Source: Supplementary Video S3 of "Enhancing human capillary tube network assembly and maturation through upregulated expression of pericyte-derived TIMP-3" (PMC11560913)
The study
The authors grow human endothelial cells (ECs, from umbilical vein), alone or with human brain pericytes carrying a doxycycline-inducible TIMP-3 (metalloproteinase inhibitor) transgene, in 3D collagen type I gels in serum-free medium with defined growth factors. They ask how inducing pericyte TIMP-3 affects capillary tube networks.

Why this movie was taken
It is one of the EC-only conditions, with doxycycline (1 µg/mL) added and no pericytes. It is single-panel transmitted light (brightfield, 10x objective) with no fluorescent marker. Filming is given as 72–120 h of culture, one image every 15 min. The printed clock starts at 0 and reads 21:15 at the end; with about 182 distinct frames it has probably passed 24 h, giving about 45 h in total. Scale bar 100 µm.

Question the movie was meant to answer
How do EC structures in the gel look and behave over this period when doxycycline is present without pericytes?

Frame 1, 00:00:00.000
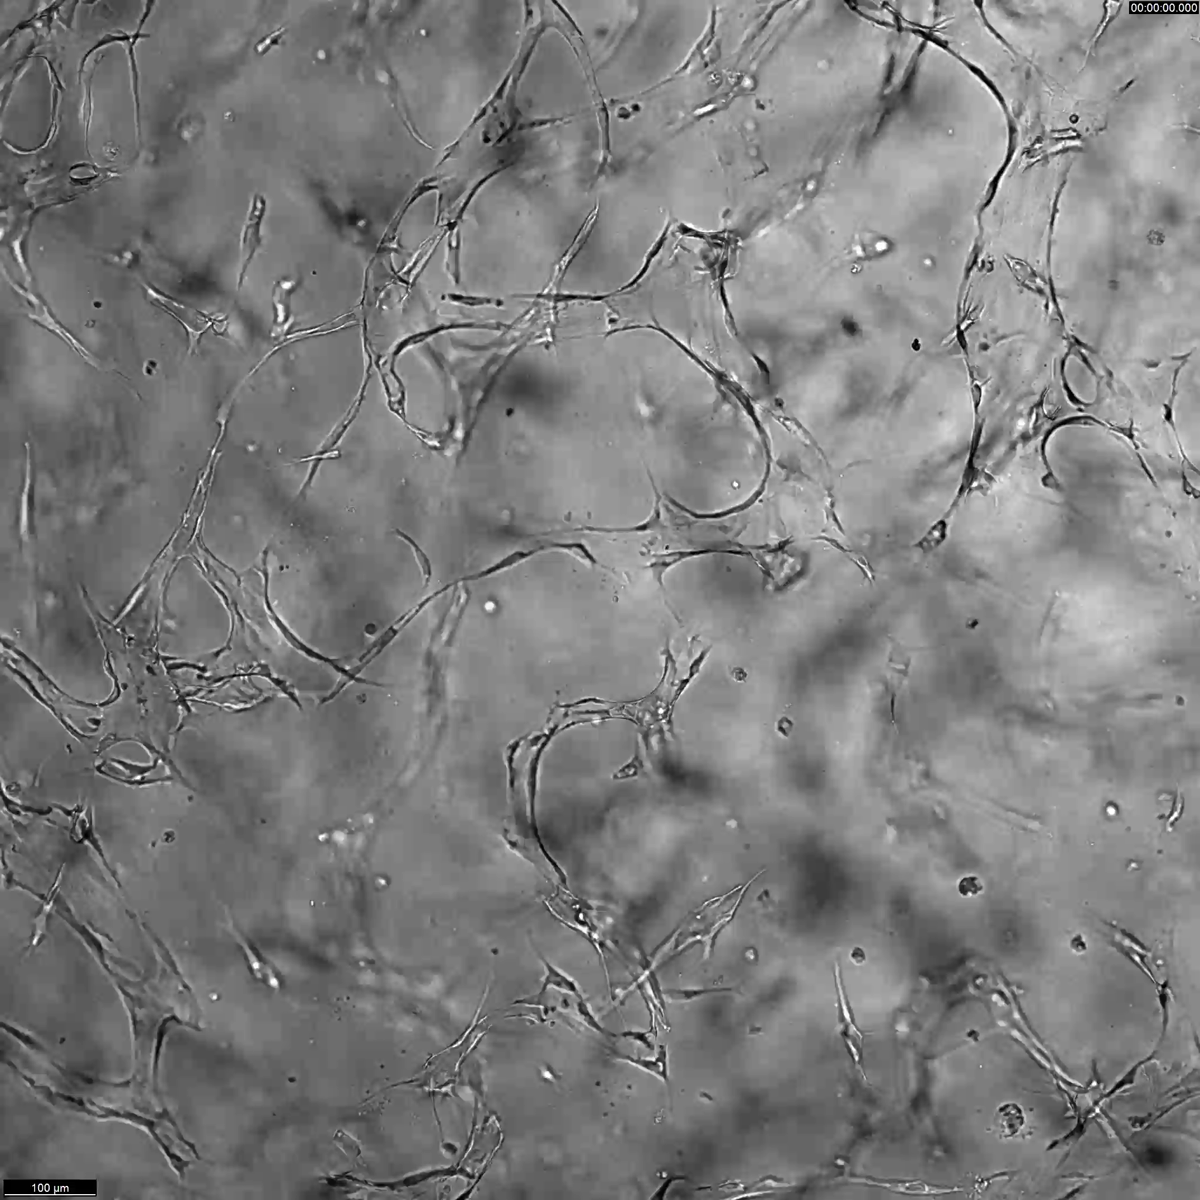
Human endothelial cells (ECs) are building capillary-like tubes inside a collagen I gel, without pericytes. In this type of culture, growth factors and collagen-binding integrins are known to drive ECs to sprout, join and hollow out lumens. Membrane-anchored metalloproteinases, chiefly MT1-MMP, clear the matrix and leave tunnels through which ECs can move and remodel. Pericytes normally travel along these tunnels, help ECs deposit basement membrane and keep tubes narrow. TIMP-3 can block the proteolysis, but with no transgene-carrying pericytes here, doxycycline has no TIMP-3 transgene to induce. The movie therefore asks what ECs do alone with the drug present, and can expose any direct effect of it.

At about 72 h of culture, the ECs have already assembled a branched but incomplete network. Paired, roughly parallel borders along several segments suggest tube walls with a lumen between them, although brightfield cannot prove the tubes are open. Smooth arcs curve around wide rounded spaces, which could be dilated lumens or collagen surrounded by tubes. Elsewhere, thin branches end blindly; in the close-up, one long strand ends in a bulky cell body, possibly a sprout tip. Isolated spindle-shaped cells remain unconnected, and scattered rounded, granular bodies are probably dead or dying cells. Blurred strands show that the network extends in depth.

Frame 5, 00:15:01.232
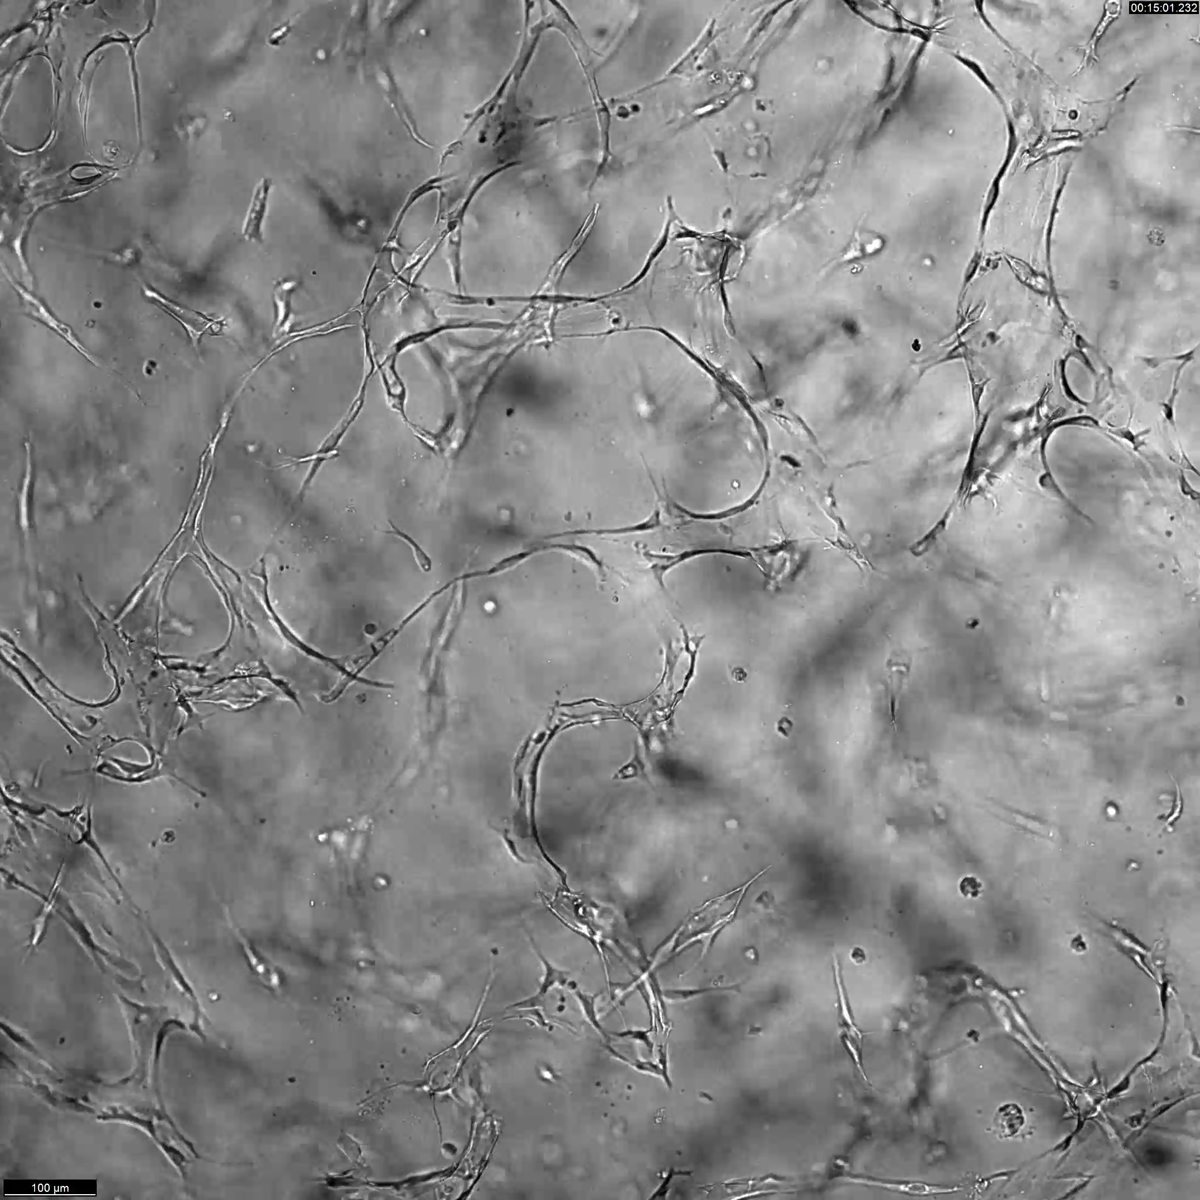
The ECs are remodelling locally while keeping the network's layout: over 15 minutes the wide loops persist, but cells at free ends and along the walls change shape. On the long strand near the right side, the bulky end cell becomes slender, yet the strand still ends in nearly the same place. If it is a sprout tip, it has reshaped without clearly advancing. Farther up the strand, ECs bear a spikier fringe of protrusions, and a thin process now trails from the free end of the neighbouring arch. One isolated cell has lost its long tail and shortened, as expected when a migrating cell releases its rear.

Such fast changes probably reflect actin extension and actomyosin pulling against collagen adhesions, more than new matrix digestion. The upper border of the central tube now looks continuous, which could mean ECs have spread along it, although a slight focus shift could also reveal an existing wall. One interval cannot show whether doxycycline affects this motility.

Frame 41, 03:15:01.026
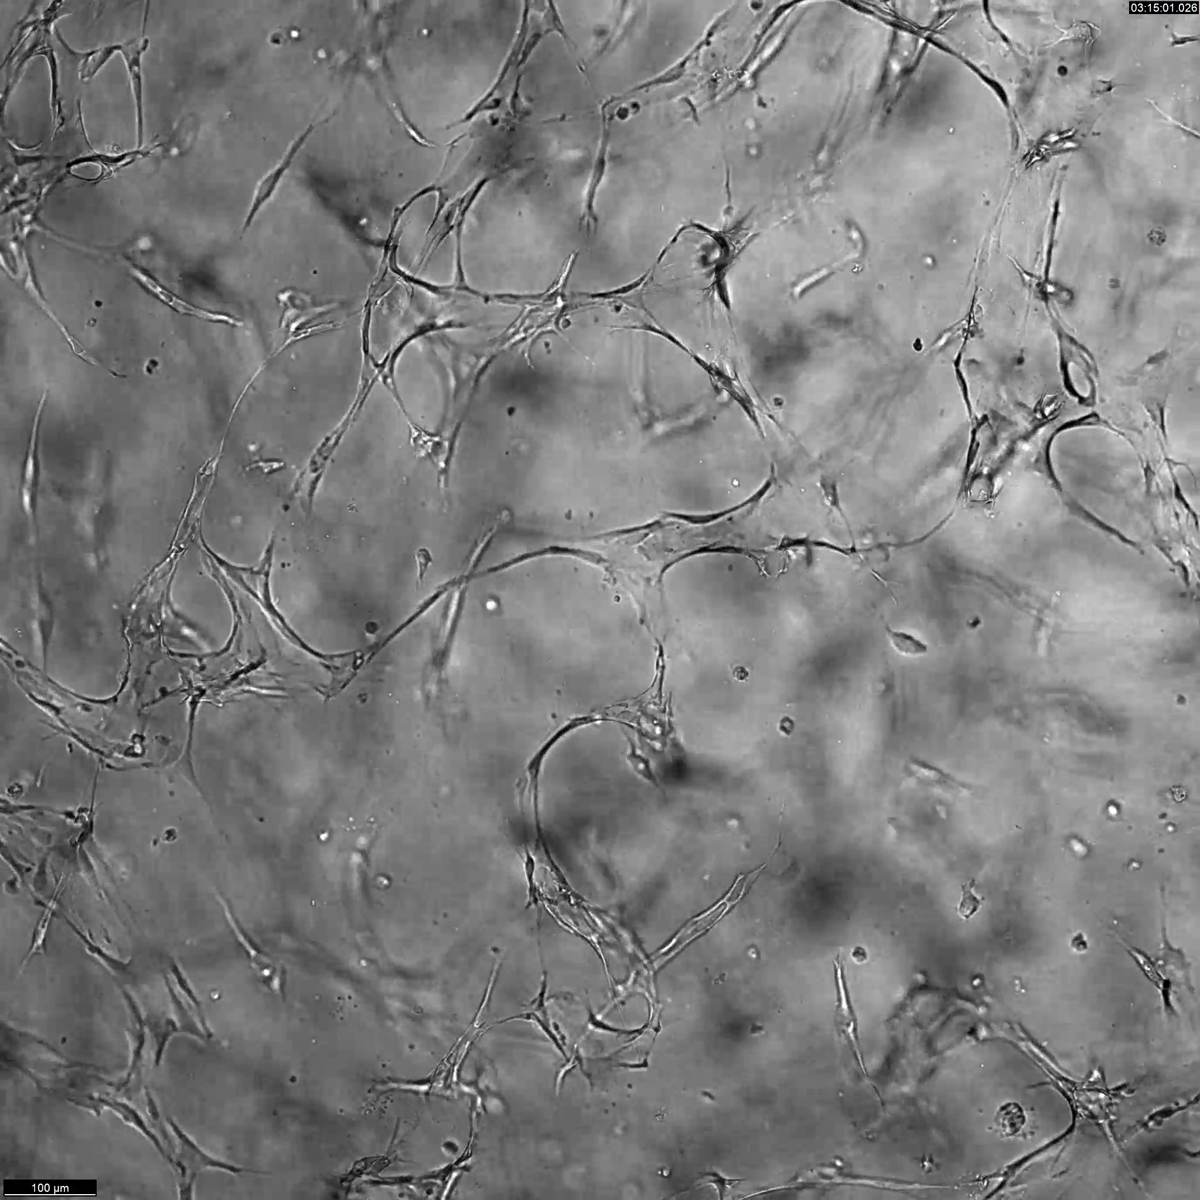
The ECs are now closing gaps in the network by joining blind ends. The strand on the right proves to be an active sprout: over roughly the first two hours its tip crosses the gap to the central tube's end, and after apparent contact the link thins into a curved cord. The free upper end of the lower arch also gains a thin bridge to the central tube. In angiogenesis generally, tip cells find neighbours with filopodia and seal contacts with VE-cadherin; here brightfield cannot show junctions or a shared lumen, and overlap in depth remains possible.

Other connections weaken. The large central loop now has a gap in its right wall, and an upper arch loses part of its side, probably through cell retraction, although focus could contribute.

An isolated EC below the new link turns from upright to sideways, extends, then shortens about 40 µm away, consistent with repolarization and rear release. ECs therefore remain motile with doxycycline present, without pericytes to stabilize tubes.

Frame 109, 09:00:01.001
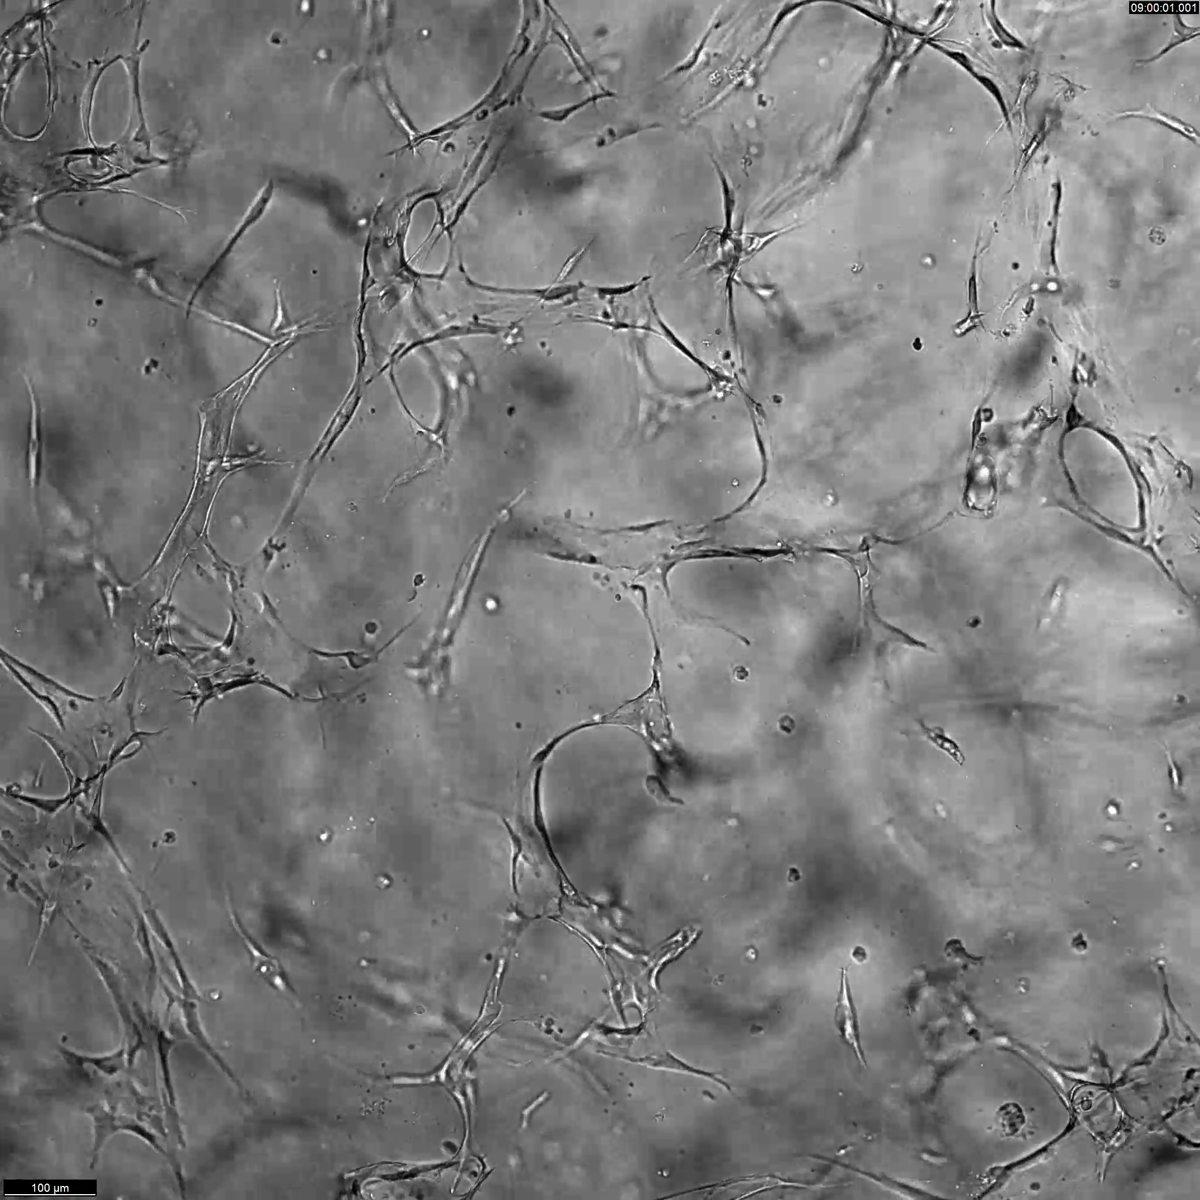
The ECs are trading connections: new links form about as readily as old ones fail, so the network keeps changing without maturing. The central tube's long left limb has parted from the lower-left cluster, and the right-hand strand that had linked to it has snapped higher up, with small granules near the break, possibly cell fragments. The new cord thickens, then thins to a faint thread late in the interval.

Meanwhile, the large loop reseals its right wall within about an hour, so the earlier gap was transient. The open right arch closes into an oval ring, and a strand from below reaches the lower arch. The isolated EC beneath the central tube rounds into a compact ball for about an hour without visibly dividing, spreads again, and then seems to be recruited: a branched process bridges it to the wall and becomes a side branch. A neighbouring sprout does the opposite, shortening by roughly 100 µm late on.

Actomyosin tension on weakly anchored tubes probably drives the breaks, and the absence of pericytes and their matrix support may contribute. Continued remodelling argues against doxycycline arresting ECs, but without an untreated control, subtler effects remain possible.

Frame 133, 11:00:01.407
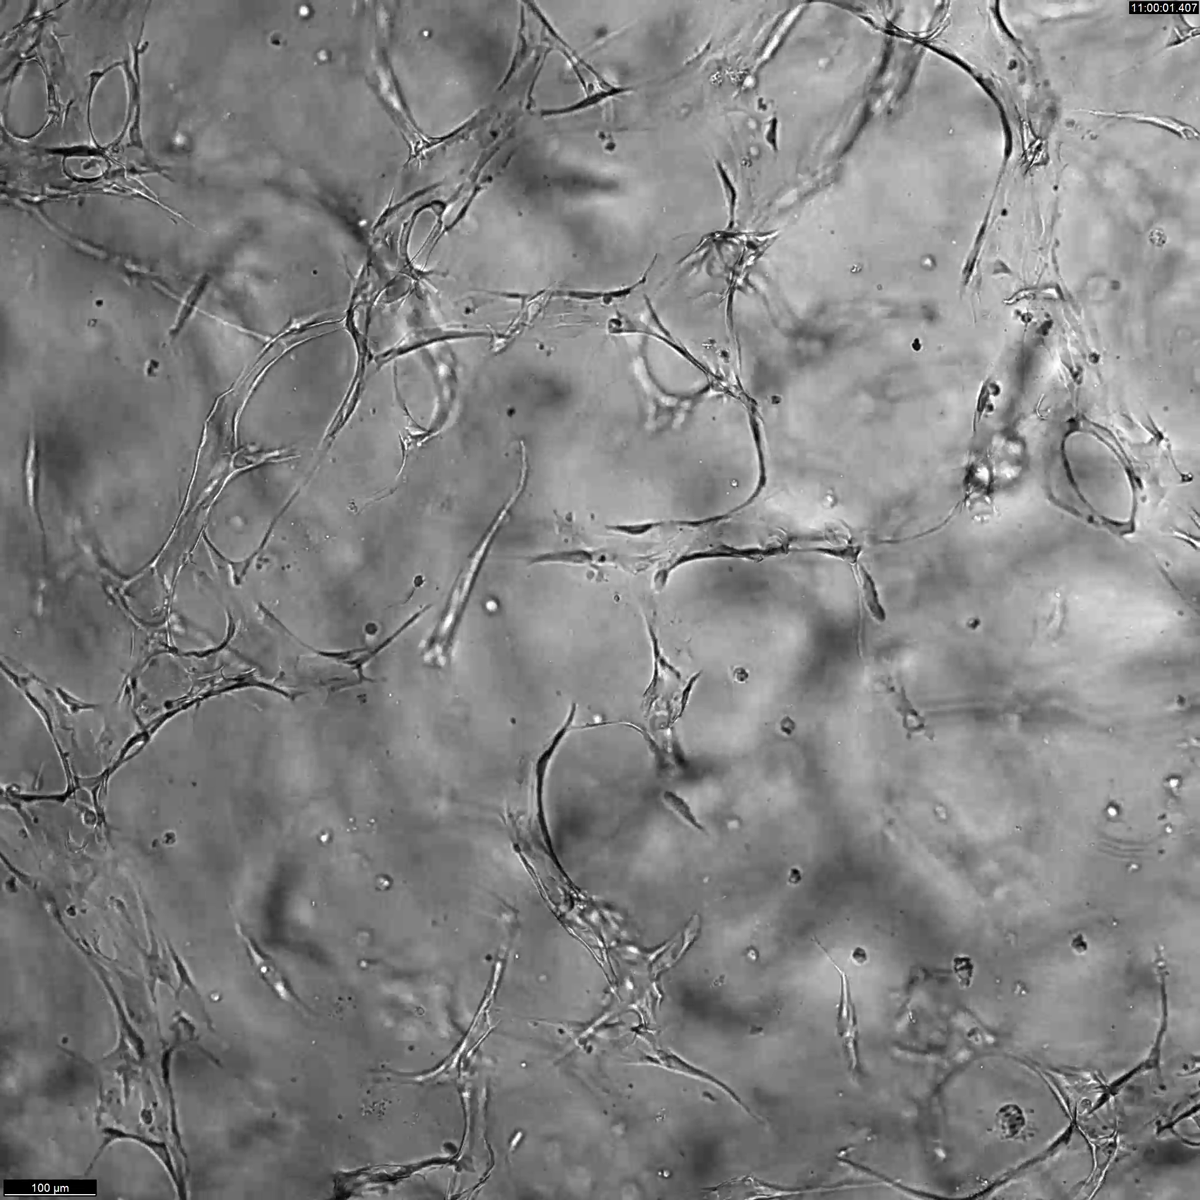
The ECs are consolidating connections on one side of the network while losing them at its centre. On the left, the upper column meets the central loop's left limb, enclosing an oval space, and the limb's lower end, which had parted earlier, joins that column at a V-shaped contact. Below, a continuous cord now links two clusters.

In the second half of the interval, the central tube loses its bridge to the lower arch, which had lasted for several hours. The strand that reached this arch from below also ends blindly again. The side branch formed by the recruited EC shortens to a club-shaped stub late on, so its incorporation did not secure a lasting branch.

These opposite outcomes suggest local competition between adhesion and actomyosin tension: ECs probably pull slack cells into new cords while weaker links give way. The closed ring on the right persists, so some structures outlast this turnover, although its lower tail fades, perhaps partly through focus. Junction strength and any direct effect of doxycycline remain unseen.

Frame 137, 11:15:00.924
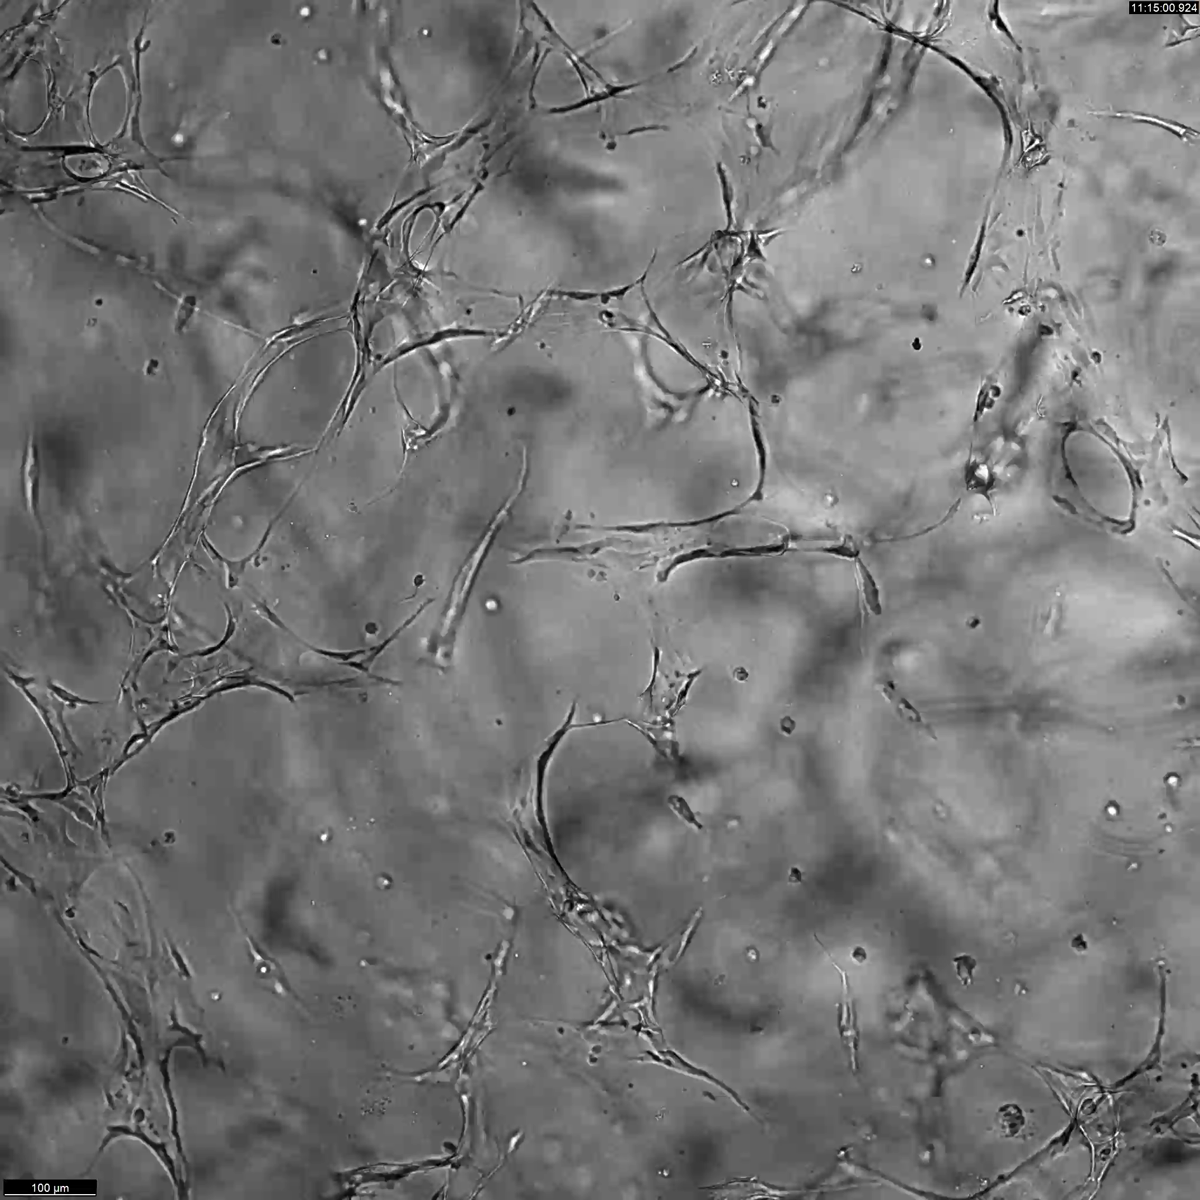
The ECs keep reshaping walls and free ends over 15 minutes, and the central tube gives the best hint yet of a lumen. Its ragged upper border is replaced by a thin, smooth dome, beside a short segment with clean parallel walls. ECs may have flattened around a fluid-filled space, perhaps by vacuole fusion as described in collagen cultures, but a spreading cell sheet or a focus change could look similar.

The long strand above the right-hand ring extends its blunt free end only slightly, by less than 10 µm. In the left loop, a wall process again reaches the opposite limb, apparently dividing the space, as it had briefly earlier; whether a junction has formed is unknown. Meanwhile, the process rising from the cluster beside the lower arch shortens, and an isolated EC at upper left contracts to about half its length.

The right-hand ring stays closed, although its lower left wall thins to a faint line and the tail beneath it loses contrast, perhaps as the wall cells stretch, with focus possibly contributing.

